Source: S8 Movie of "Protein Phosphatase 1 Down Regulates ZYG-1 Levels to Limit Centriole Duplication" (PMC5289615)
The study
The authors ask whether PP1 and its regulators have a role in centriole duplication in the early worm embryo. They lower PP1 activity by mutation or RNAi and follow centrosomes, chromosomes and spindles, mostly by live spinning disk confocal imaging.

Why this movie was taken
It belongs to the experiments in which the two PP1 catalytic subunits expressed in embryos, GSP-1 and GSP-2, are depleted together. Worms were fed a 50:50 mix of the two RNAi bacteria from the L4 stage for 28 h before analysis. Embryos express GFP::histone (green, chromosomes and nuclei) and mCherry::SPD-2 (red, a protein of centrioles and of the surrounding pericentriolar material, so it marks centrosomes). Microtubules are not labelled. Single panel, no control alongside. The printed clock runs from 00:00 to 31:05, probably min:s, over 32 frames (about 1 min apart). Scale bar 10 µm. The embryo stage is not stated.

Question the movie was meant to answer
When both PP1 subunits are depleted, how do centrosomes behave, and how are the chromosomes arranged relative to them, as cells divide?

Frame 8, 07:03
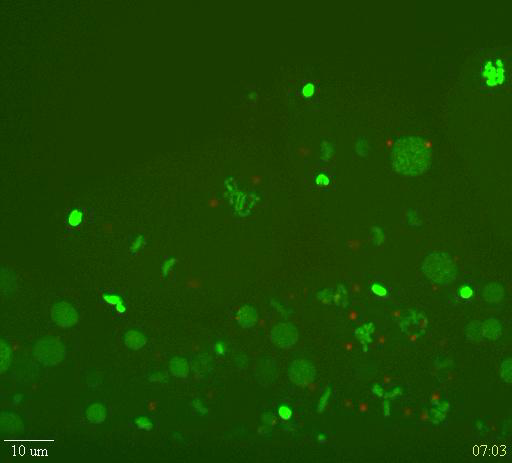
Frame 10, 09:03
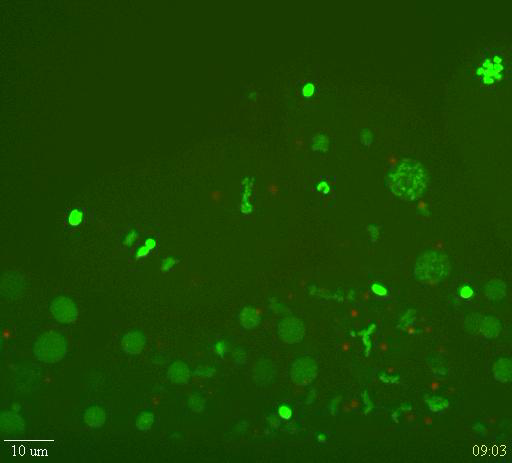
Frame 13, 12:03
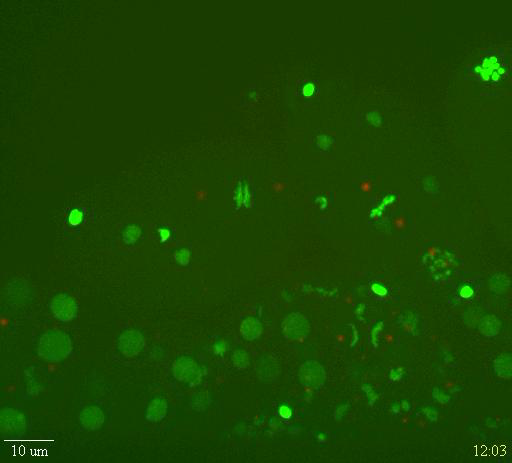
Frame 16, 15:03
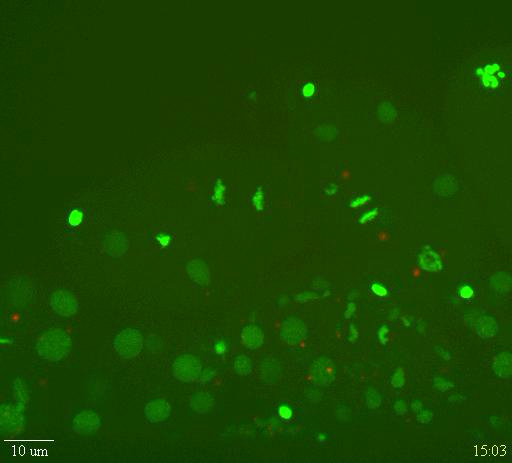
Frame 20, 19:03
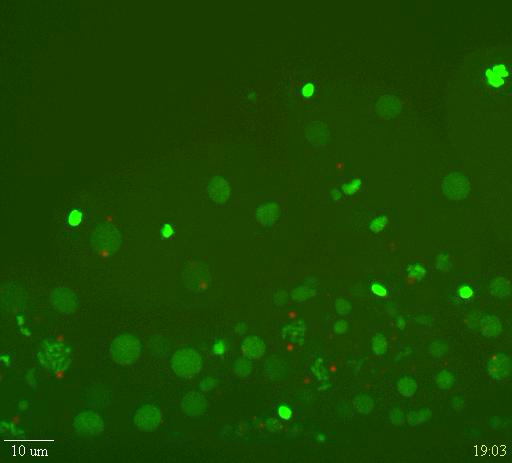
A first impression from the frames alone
Extra centrosomes first appear one cycle after a clean bipolar division, in both young embryos. Frames: AB, P1 and all cells of the four-cell embryo divide into two sets. In the next cycle one AB daughter shows a faint third focus (21:03-22:03), and in the neighbouring embryo a nucleus that is probably an AB granddaughter gains a third focus from about 28:04, with three spaced foci at 31:05. Inference: this is the delay expected if a mother centriole makes two daughters in one cycle and they become separate poles only after disengaging in the next. A failed division is not needed, since the previous anaphase gave two well-separated nuclei. The sperm centriole pair and maternally loaded PP1 may also shield the first cycles.

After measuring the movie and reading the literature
Extra spindle poles after a clean first split
In worm embryos depleted of PP1, two cells in this movie that came from two-way divisions show signs of a third spindle pole in the next cycle, one by inference and one by a dim spot, a delay that the source paper already reports and explains.

What cannot be tested here comes first: SPD-2 marks centrosomes but does not count centrioles, neither third pole was traced to a parent, and no membrane is labelled. The cause is therefore taken from the paper.

A new centriole normally stays attached to its mother through mitosis and becomes a separate pole in the next cycle. If a mother makes two daughters, the spindle should look normal once and then go wrong. The first reader saw this in both young embryos.

In the left embryo, AB and P1 divide with one pole on each side of the chromosome plate, at 83-89 degrees to it. In the next cycle, 1 of the 2 AB daughters goes wrong, though not for the reason given. The faint focus at frames 21-23 reaches only 7.3, barely above the matched null (third peaks of other nuclei, n=35, up to 6.7), and does not persist. The chromosomes tell more: at frames 27-29 the plate lies parallel to the line between the two visible poles (1.5-5.9 degrees), at frame 29 both poles are on one side, and three chromatin masses then separate, one on the far side. That fits a third pole out of focus, which is inferred.

In the right embryo, 1 of 4 AB granddaughters shows a third focus at frames 29-32 (6.6, 7.8, 7.1, 9.9); three of the four values exceed the null and the first does not. None of the 4 four-cell-stage cells showed an evident third focus, although weak second poles in ABa and ABp make this absence uncertain. Onset is thus one cycle later than in the left embryo, and the movie ends before this cell divides.

In other movies, S5 shows the sequence, with three foci in 2 of 4 cells, and S6 with extras at 3 of 4 nuclei. S7 has extras but starts too late. S4, the same RNAi, has none in 2 AB daughters, which is compatible with the paper's 4/10.

Extra daughters hidden for one cycle remain the best explanation. Failed cytokinesis is unlikely, since the earlier nuclei separated and three is an odd number. Fragments of pericentriolar material are not excluded in this movie.

The source paper says all this: text, Fig 5B, 5D-G and S1C give the delay, counts, doubled daughters (in sds-22) and scheme. A later chd-1; dpl-1 paper argues alike for other genes. The finding is sound in outline but already published.

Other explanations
Probabilities 1-3 are for cause if the third pole is real; 4-6 ask whether a given one is real.
1. Failed cytokinesis doubling centrosomes (about 5%). For: PP1 loss gives anaphase bridges (S4). Against: AB nuclei well separated before the next cycle; failure predicts four poles, not three. No membrane marker, and a fourth out-of-focus pole cannot be excluded.
2. PCM fragments without centrioles (about 5%). For: right third focus is dimmer (6.6-9.9 versus 10-32). Against: foci in S5 persist as separate spots; SIM in sds-22. Not excluded here.
3. De novo or same-cycle reduplication (about 5%). The paper cannot rule it out; 1 of 79 extra centrosomes was not traceable.
4. Compression or focus artefact: about 70% for the left f21-23 focus; about 20% for the right third focus (only 3 of 4 frames exceed the null).
5. Left AB daughter bipolar but tilted, with lagging chromatin (about 15%). Against: both visible poles on one side of the plate and a third mass leaving on the other.
6. Right third focus belongs to a cell above or below (about 15%). It keeps to the nuclear rim, but there is no 3D data.

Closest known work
PMC5289615 (source, opened): same observation, timing and mechanism, with counts and SIM. Nothing of the main claim is left as new; only a possible later onset in one RNAi embryo.
PMC9009770 (chd-1; dpl-1, passages opened): nearest other paper. No extra centrosomes at the one-cell stage, multipolar cells at 2-6 cells, extras visible when mother and daughter separate, odd number used against failed cytokinesis. Differs in genes (CDK-2/SAS-6 route).
PMC5278433 (CK2; keyword search only, no matching passages; abstract).
PMC1885955 (Drosophila over-duplication by overexpression; abstract only).

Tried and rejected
Raw red channel: ringing round bright chromatin from chroma compression, replaced by E. P1-daughter null alone: too easy, since those nuclei are not condensing, so a matched third-peak null was added; it is higher (up to 6.7) and narrows the margin. EMS daughters as null: rejected, probably real centrosomes (10.3 at f24). Faint f21-23 focus: rejected as evidence. Failed cytokinesis: rejected as main cause. S1 as a centrosome control: rejected, labels tubulin. S4 as a repeat: it counts against, 0 of 2 AB daughters.

